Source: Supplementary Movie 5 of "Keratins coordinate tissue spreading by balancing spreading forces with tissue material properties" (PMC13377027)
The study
The authors examine keratin filaments in the enveloping cell layer (EVL), a thin surface epithelium that spreads over the yolk cell in living zebrafish embryos. The neighbouring yolk syncytial layer (YSL) contains actomyosin that pulls on the EVL margin. They alter this pulling and film keratin.

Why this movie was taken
It compares two Tg(krt18:Krt18-GFP) embryos, in which green reports GFP-tagged keratin 18; no colour scale is given. Left, labelled Control: injected with phenol red. Right, labelled CARhoA: injected in marginal blastomeres with mRNA for constitutively active RhoA, intended to increase YSL contractility and pulling. Lateral view near the EVL-YSL boundary, 10 min per frame. The printed clock runs from 04:00:00 to 07:30:00, apparently hours after fertilisation (the description says 4.5-7.5 h). Scale bar 25 µm.

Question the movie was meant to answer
How do the amount and arrangement of keratin in EVL cells compare over time between the control and CARhoA embryos?

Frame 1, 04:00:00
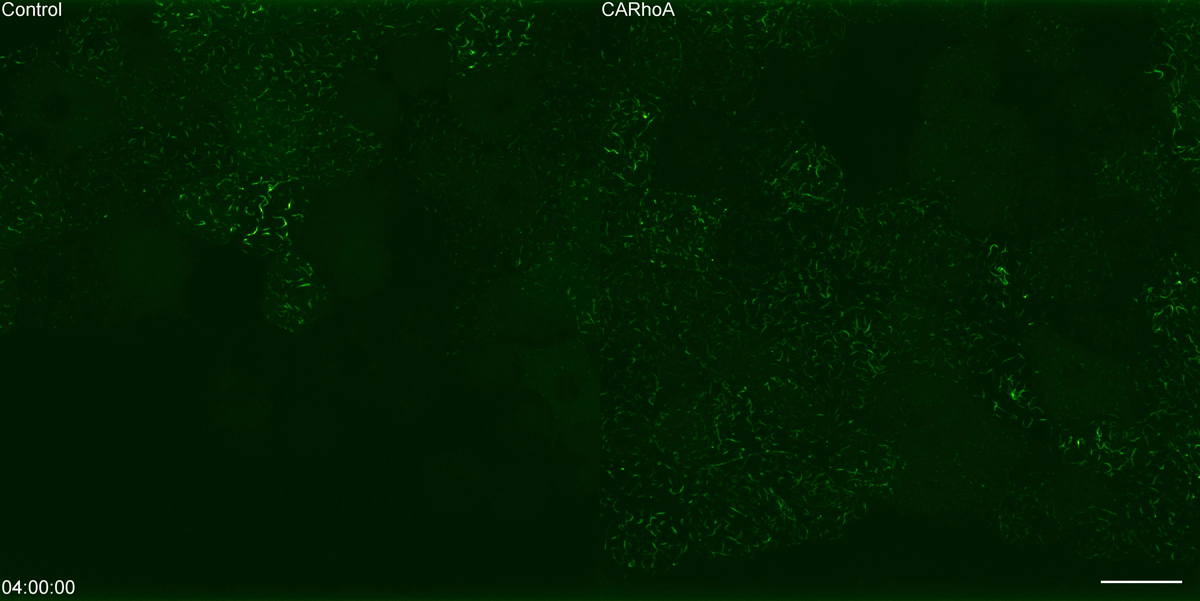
The EVL is the embryo's outer epithelium, about to spread over the yolk cell during epiboly. Its margin is attached to the YSL, whose actomyosin pulls it toward the vegetal pole. Keratins 8/18-type proteins pair into heterodimers that assemble into filaments; in other epithelia these bundle, anchor at desmosomes and let cells stretch without breaking. Constitutively active RhoA should raise YSL myosin contractility, so the experiment asks whether stronger pulling from outside changes how much keratin EVL cells build and how they arrange it.

At 4 h, keratin is still at an early stage of assembly in both embryos. Krt18-GFP forms short, curved, mostly separate filaments scattered through the cytoplasm, with a few denser tangles but no network spanning whole cells. Neighbouring cells differ greatly: some are packed with filaments, while others hold only specks or a diffuse haze, sometimes with a dark nucleus, probably soluble or not yet assembled keratin. This patchiness suggests that cells begin accumulating or assembling keratin at different times, though uneven transgene expression could contribute.

Filament-bearing cells already cover more of the CARhoA field and reach further toward the yolk side. That could be an early effect of RhoA, but differences in stage, expression or positioning between two embryos could explain it equally well, so the later change matters more than this starting gap.

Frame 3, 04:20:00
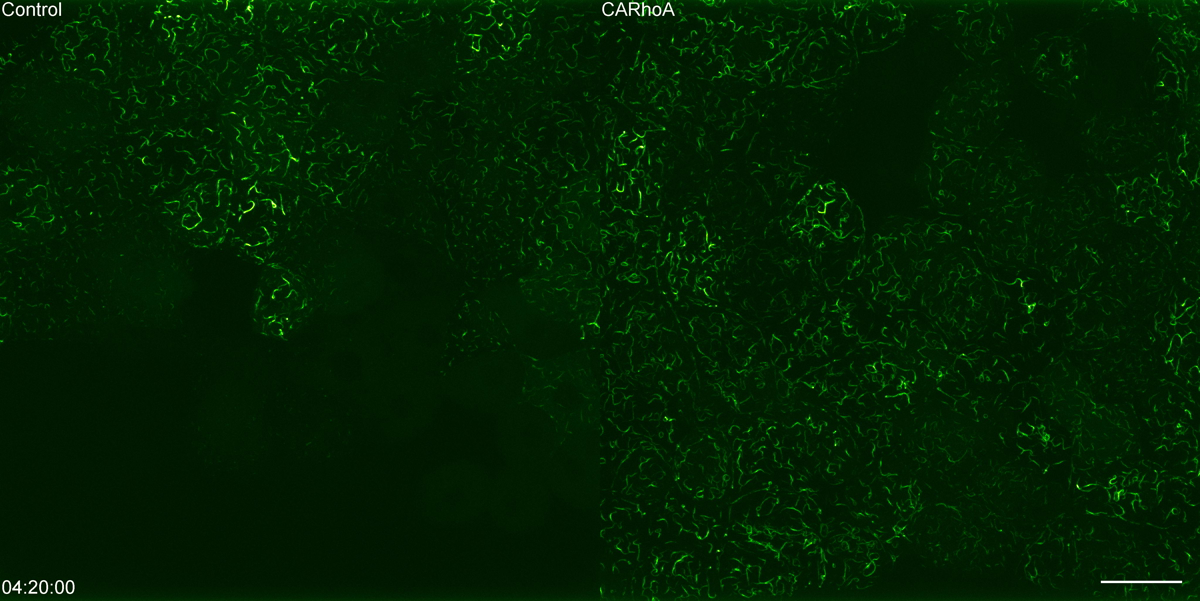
EVL cells in both embryos are lengthening their keratin particles into filaments. The short rods of 4 h have become longer, curved and sometimes looped threads, some touching or crossing, though still not a continuous network. Little changes in the first 10 min, and most of the gain comes in the second. Because both embryos step up together, a focus or acquisition change may add to the brightness, but it would not easily explain the longer filaments. In other cells, keratin filaments grow by adding soluble subunits and by joining end to end; both probably operate here.

More cells have also joined in. In CARhoA, cells that held only specks or haze now contain fine filaments, leaving few empty patches. Control cells away from the margin thicken their filaments similarly, while several nearer the yolk remain diffuse. The CARhoA lead therefore persists, but since control is assembling too, this interval shows shared developmental assembly more clearly than a response to RhoA.

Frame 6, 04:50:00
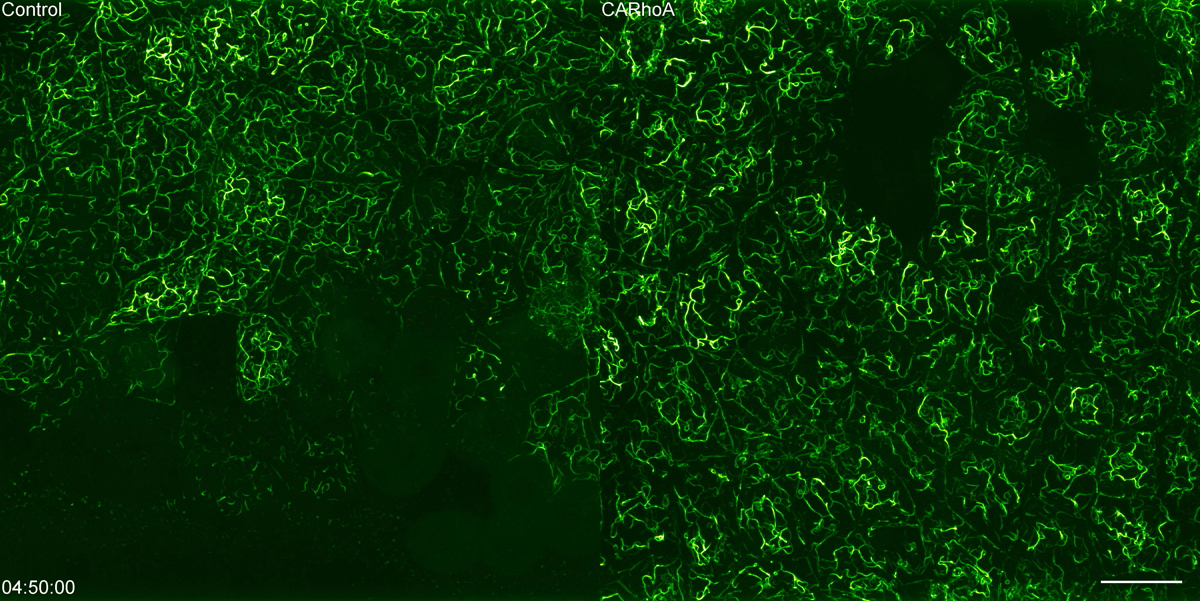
EVL cells in both embryos are turning separate keratin filaments into networks. Krt18-GFP threads lengthen, thicken and increasingly touch, and the total signal climbs by similar steps every 10 min, so assembly looks steady rather than sudden, probably through continued subunit addition, end-to-end joining and bundling. The filaments remain wavy and looped, so most are probably still slack rather than pulled straight.

Their arrangement is also becoming ordered. Many CARhoA cells now hold curved bundles around a rounded, darker centre, probably a cage around the nucleus. Control cells show similar loops, plus long straight strands that probably follow cell borders, where keratin could anchor at desmosomes; a few such strands appear in CARhoA too. Near the control margin at 4:40, filaments converge on one point and a bright neighbour is drawn into a wedge toward it, probably around a cleavage furrow.

A rounded, bright control cell near the margin shifts yolkward by roughly 15–20 µm, consistent with the sheet spreading. Below it, a late-starting cell gains short particles, while some cells in both embryos remain empty. CARhoA still has the wider filament-bearing area, but filament-rich control cells now look comparably dense, so a RhoA effect on keratin amount is not yet clear.

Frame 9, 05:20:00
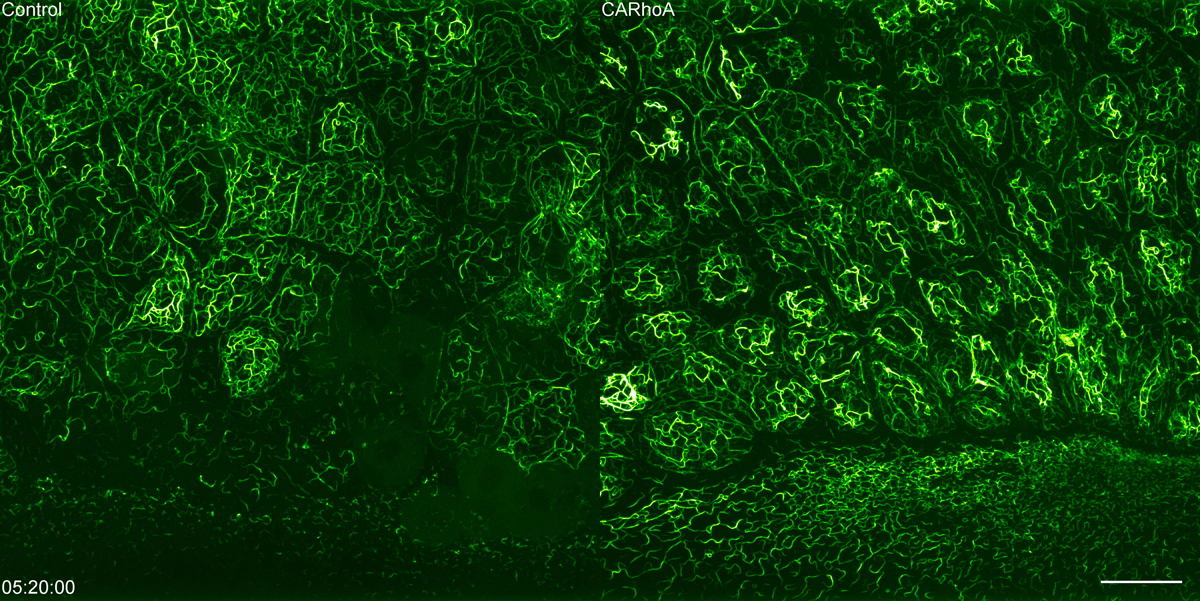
EVL cells in both embryos are now building continuous, nucleus-centred keratin networks. In control, separate threads have joined into meshes with rounded cages and long peripheral strands, and a few cells near the margin have gained dense nets, though others remain diffuse. A control cell appears to divide at 5:10, keeping its filaments assembled: they radiate from one point between two rounded halves.

In CARhoA, thick looped bundles gather around cell centres by 5:10. At 5:20 both embryos sit differently in view, their cells displaced away from the yolk by about 20 µm in control and 95 µm in CARhoA. The same CARhoA cells, with the same coils, can be recognised after the shift, so the empty cells have left the view rather than started assembly. The EVL margin is now visible and, beyond it, a dense array of short, wavy filaments, probably YSL keratin; control has sparser particles in the corresponding region. Several CARhoA cells near the margin look elongated toward the yolk with filaments aligned the same way, consistent with stronger pulling but not proof of it.

The wider CARhoA coverage noted earlier probably partly reflected a view that stopped short of the margin.

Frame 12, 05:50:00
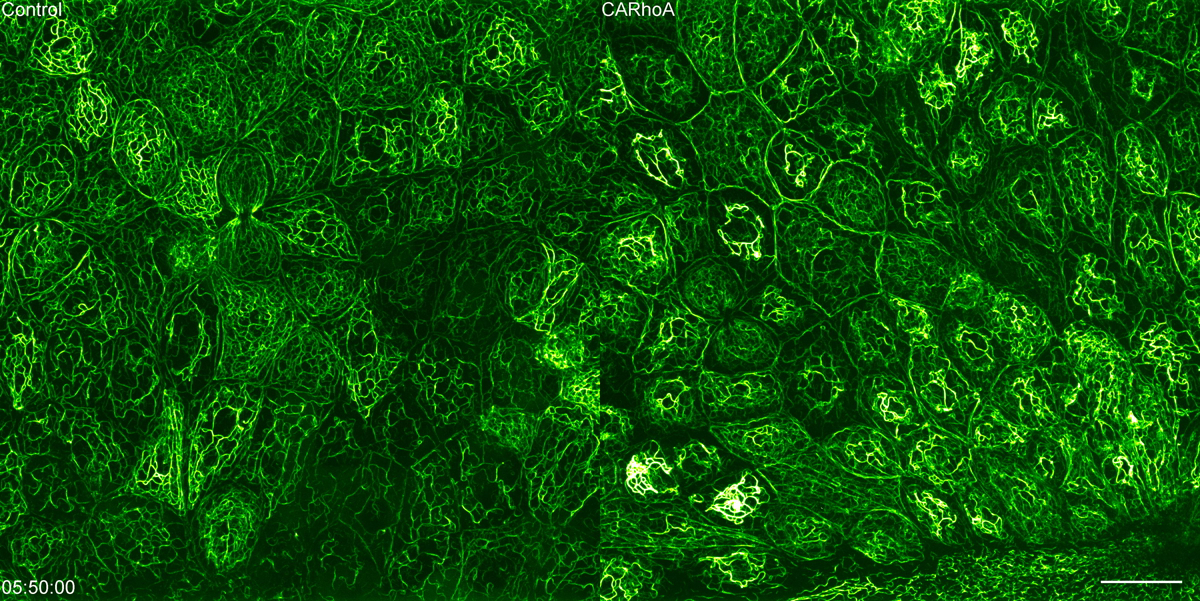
EVL cells are filling in their keratin networks while continuing to divide. Fine filaments now cross most of the cytoplasm in both embryos, joining cages around cell centres to the periphery. Border-following cables become especially clear in CARhoA after 5:30, outlining whole polygons, probably where filaments anchor at desmosomes.

A large CARhoA marginal cell pinches in two at 5:30, its filaments converging on the furrow like a bow-tie; by 5:40 its daughters are separate ovals. A second CARhoA cell, further from the margin, divides the same way at 5:30 and another at 5:40, while control cells form bow-ties at 5:30, 5:40 and 5:50. The network therefore seems to be partitioned rather than fully dismantled, although 10-min sampling could miss a brief loss, and daughters carry finer meshes than the coarse coils of some neighbours.

EVL cells advance furthest nearest the yolk: about 50 µm against 33 µm in control and 32 µm against 25 µm in CARhoA, which fits a sheet stretching over the YSL. CARhoA cells also slide about 25 µm along the margin toward its elongated, filament-rich cells, perhaps because pulling is concentrated there. Drift and curvature may contribute, so speeds cannot be compared. Control is now nearly as fully covered; CARhoA differs mainly in its thick, bright central bundles.

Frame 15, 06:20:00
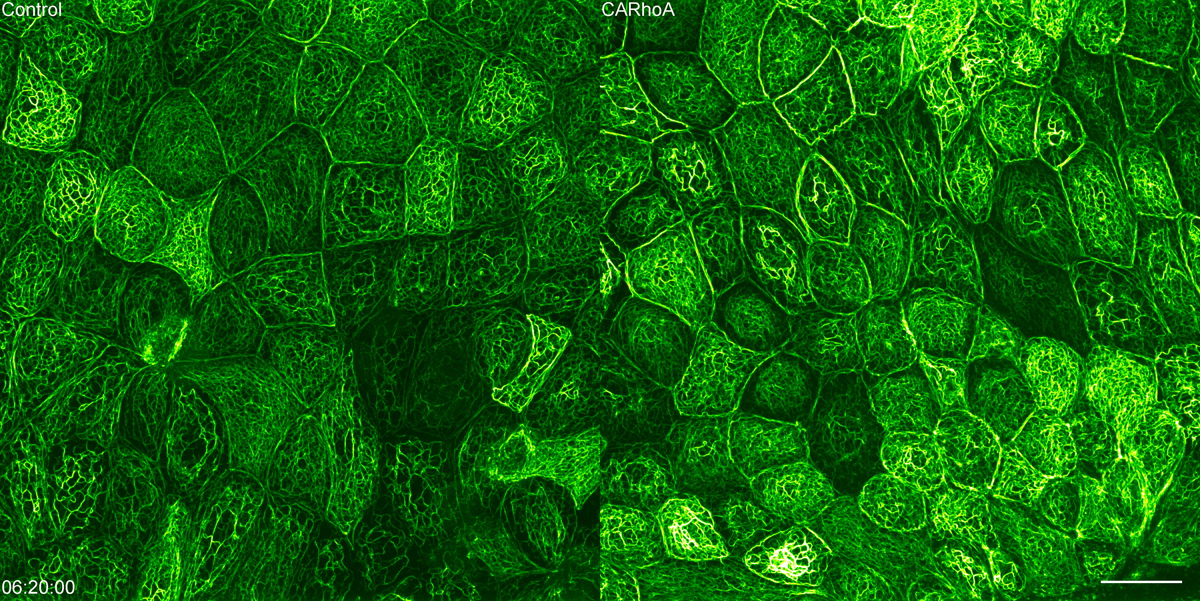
EVL cells are converting coarse central keratin coils into fine, dense meshes that span the whole cell, while reinforcing their borders. Several CARhoA cells that held a few thick loops at 5:50 fill progressively with thin strands, and their border cables thicken and straighten into polygons. Filament remodelling or unbundling plus continued assembly could produce this, with peripheral bundles probably anchored at desmosomes. Straight cables fit a tissue under tension, but tension is not measured here.

Control cells follow the same course more weakly: their meshes become finer and their borders sharper, yet several cells toward the yolk keep sparse, wavy filaments. CARhoA cells on the yolk side become conspicuously bright, including a group of compact, rounded cells. Mean Krt18-GFP in CARhoA rises from about 1.2 to 1.4 times control, so a difference in amount is now opening, consistent with stronger pulling, though uneven transgene expression remains possible.

Divisions continue, with keratin bow-ties in control at 6:00 and CARhoA at 6:10. One small control cell, about 15 µm across, has held speckled rather than filamentous keratin since 5:10. By 6:10–6:20 a bright bar forms along one of its borders and neighbours' filaments point toward it, as if it were being squeezed or its keratin were collapsing.

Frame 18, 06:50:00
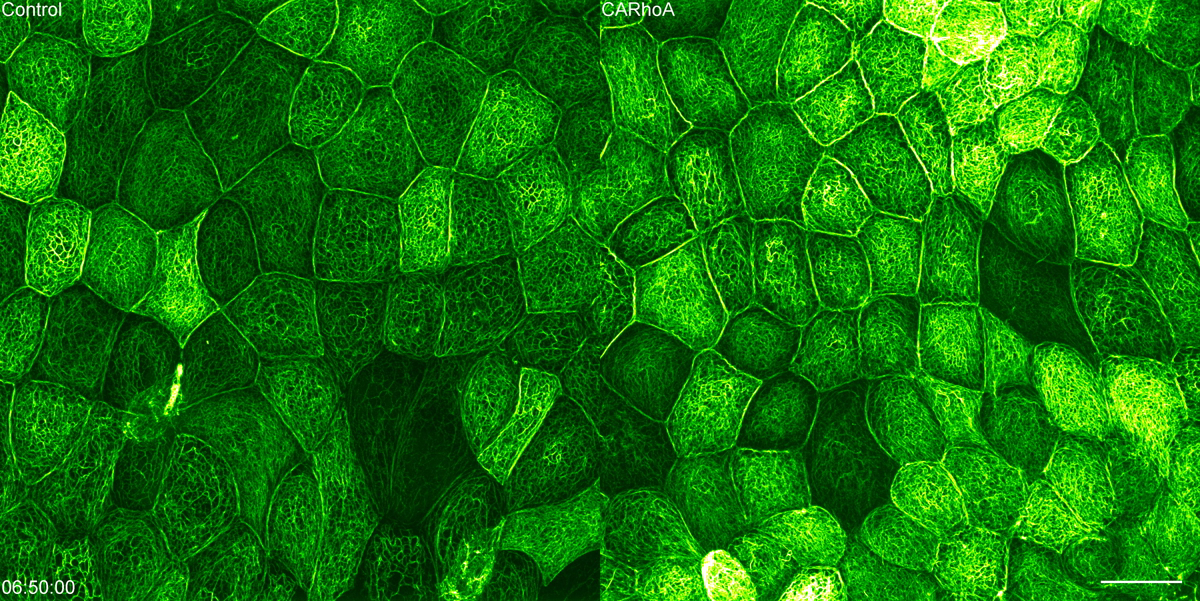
EVL cells in both embryos are continuing the change from coarse keratin coils to fine, cell-wide meshes. In CARhoA, most thick loops still present at 6:20 shrink to small remnants or vanish over the next 20-30 min as thin strands fill the gaps, probably through unbundling plus continued assembly. Control cells do the same about 10–15 min later, including several near the yolk that had held sparse, wavy filaments, so part of the earlier CARhoA lead was probably timing.

Cell shape changes alongside: curved or lens-shaped CARhoA cells become close-fitting polygons, and control borders gain thin, continuous keratin cables. In both embryos, cells nearer the yolk move further yolkward than those furthest from it, about 20 against 8 µm in control and 11 against less than 1 µm in CARhoA, suggesting the sheet is stretching, although drift or curvature may contribute. CARhoA keeps brighter meshes and, at many borders, thicker cables, consistent with a response to stronger pulling. Yet dim cells persist beside bright ones in both embryos, so cell-to-cell expression differences still matter. No clear new keratin bow-ties appear.

The bar on the speckled control cell grows into an intense rod about 18 µm long by 6:40. Neighbours' border cables cross the speckled area, suggesting that it lies at another depth, as a cell leaving the sheet would. A second speckled control cell, nearer the yolk, breaks into coarse flecks.

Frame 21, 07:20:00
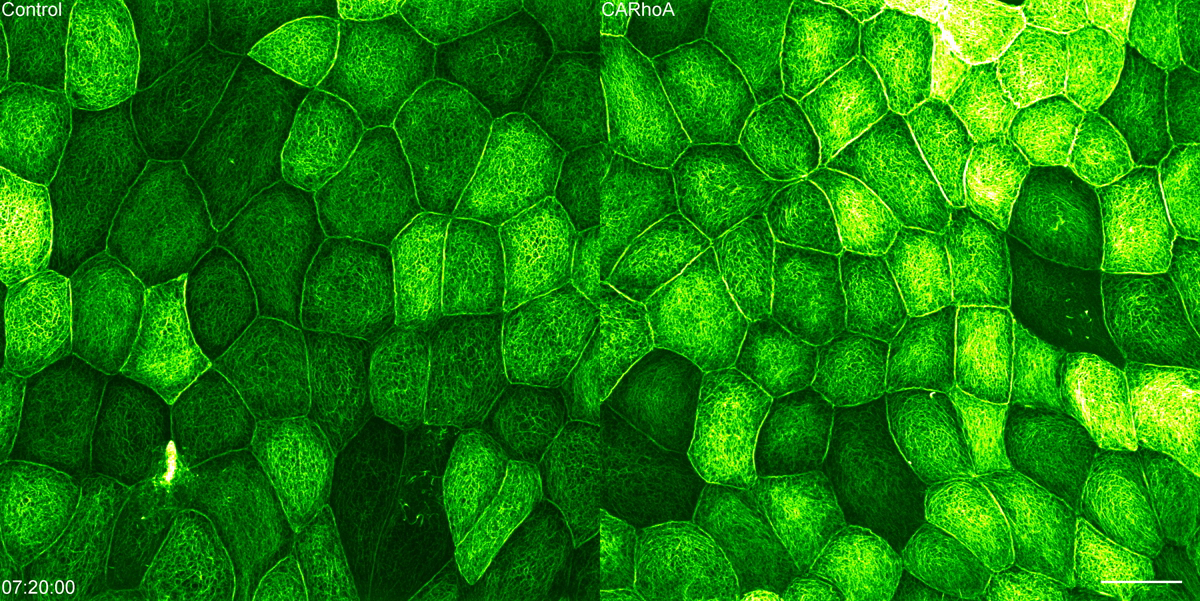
EVL cells in both embryos are consolidating their cell-wide keratin meshes. Over the whole half hour, the remaining coarse loops gradually give way to finer, denser strands, and Krt18-GFP rises by about 13% in control and 18% in CARhoA. In CARhoA the interior mesh now rivals the border cables, so the difference lies mainly in keratin across the cell body, and the brightest cells saturate the display, which understates it. This fits a response to stronger pulling, but expression differences remain possible: nearly empty cells persist in both embryos, now holding a few bright specks, probably keratin particles or small aggregates.

A CARhoA cell divides at 7:00. Its border keratin is drawn into the furrow, and neighbours' borders converge there, while both halves keep a mesh. By 7:20 the daughters have fine meshes and continuous borders around this shared meeting point, so the new arrangement is in place within 20 min.

Control cells nearer the yolk move about 25 µm yolkward, against 12 µm for those furthest from it. CARhoA cells show the same gradient over shorter distances, about 9 against 3 µm. Both fit sheet stretching, though drift or curvature may contribute.

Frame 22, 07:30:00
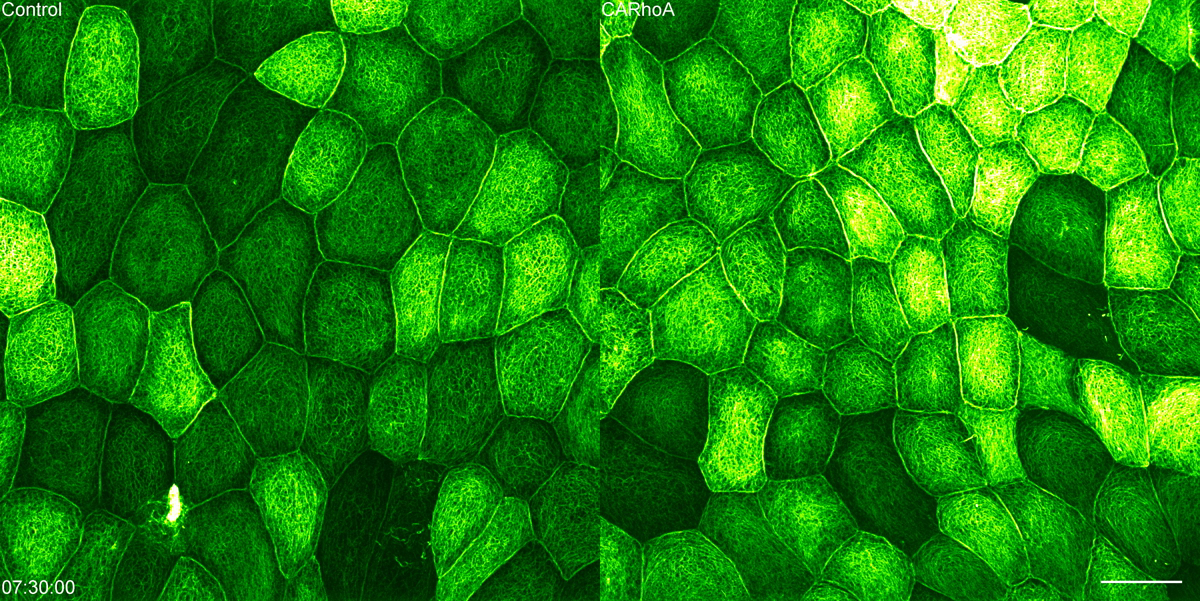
EVL cells have reached a mature-looking keratin state in both embryos: fine, cell-wide meshes within continuous border cables, with little further remodelling in these 10 min. Cells in both embryos keep their relative brightness and their neighbours. The CARhoA cells around the recent division site still meet close to a shared point, so those contacts appear stable.

Control cells keep moving yolkward, about 6 µm furthest from the yolk and 10 µm nearest it, again consistent with stretching. CARhoA cells advance only 1–3 µm, though drift prevents a comparison of speeds.

In control, the intensely bright rod of Krt18-GFP travels with the junction where several cells meet. It has shortened from about 18 to 14 µm since 7:00 and thickened from 3 to 5 µm, with curved filaments beside it. Because it arose on a small speckled cell that the surrounding cells have closed around, it is probably the remnant of a cell leaving the sheet, although keratin collapse within a cell that stays cannot be excluded.

Overall, both embryos progress from short filaments to meshes, but CARhoA ends with more bright, densely filled cells and about 1.5 times the mean signal, a minimum because its brightest cells saturate. That supports more keratin under stronger pulling, tempered by mosaic expression, shifted views and only one embryo each.

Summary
The EVL is the embryo's outer epithelium. Its margin is attached to the YSL, whose actomyosin pulls it over the yolk, and its keratin network probably helps its cells bear that load. At 4:00, cells in both embryos hold short, separate Krt18-GFP filaments or diffuse signal. By 4:50 the filaments have lengthened, looped and begun to join. Between 5:20 and 5:50 they form nucleus-centred cages linked to the cell periphery, with border cables clearest in CARhoA, while dividing cells partition their networks between daughters. From about 6:00 to 7:20, coarse coils gradually give way to fine, cell-wide meshes, probably through unbundling plus continued assembly, and cells become close-fitting polygons. In both embryos, cells nearer the yolk move further yolkward, consistent with stretching. By 7:30 remodelling has slowed, and both embryos have meshes framed by border cables. Brightness still differs greatly between neighbouring cells.

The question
The movie answers partly. Keratin increases and follows the same sequence in both embryos: short filaments (4:00), loops and early networks (4:50), cages with peripheral filaments (5:50), then fine meshes within border cables (6:50, 7:30). Mean Krt18-GFP in CARhoA is about 1.2 times control at 4:00 and 5:50, then 1.4 at 6:20 and at least 1.5 from 6:50, when its brightest cells saturate. CARhoA also reaches the fine mesh about 10–15 min sooner. The final difference is therefore mainly in amount and density, not in type of arrangement. This supports more keratin under stronger pulling, and a second pair of embryos in the same study differs in the same direction, by about twofold. However, there is one embryo per condition here, expression is mosaic, CARhoA starts ahead, both views shift by 5:20 (CARhoA much further), and neither tension nor RhoA activity is shown. Timing alone is weak evidence, since another control embryo from the study still holds coarse coils at about 7:27.

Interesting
First, dividing EVL cells keep filamentous keratin, which converges on the furrow as a bow-tie (control, 5:50). Mouse trophectoderm instead gains diffuse keratin on entering mitosis (PMC4355630), so retention here could preserve mechanical continuity. I am confident of the pattern at 10-min sampling, not the function. Test: image keratin faster with membrane and desmosome markers, then measure division and tissue integrity after keratin depletion.

Second, coarse perinuclear coils become fine meshes in both embryos (5:50 to 6:50). Cultured epithelia under large, sustained stretch do the reverse, gathering keratin into thick star-like bundles (PMC13558057), so stretch alone may not explain it. Coils might supply filaments to the mesh, or disassemble while new keratin is made. The change is clear, its source uncertain. Test: photoconvert tagged keratin in coils and follow it, with and without translation block.

Third, a small control cell with speckled keratin, visible from 5:10, gains a bright bar by 6:10–6:20 that becomes an intense rod, then shortens from 18 to 14 µm as neighbours meet around it (7:00 to 7:30). Basal extrusion of EVL cells has been filmed in rab25b mutants (PMC8034978), so this is probably a cell leaving the sheet, though collapsed keratin remains possible. Test: take z-stacks with membrane, nuclear and apoptosis markers.

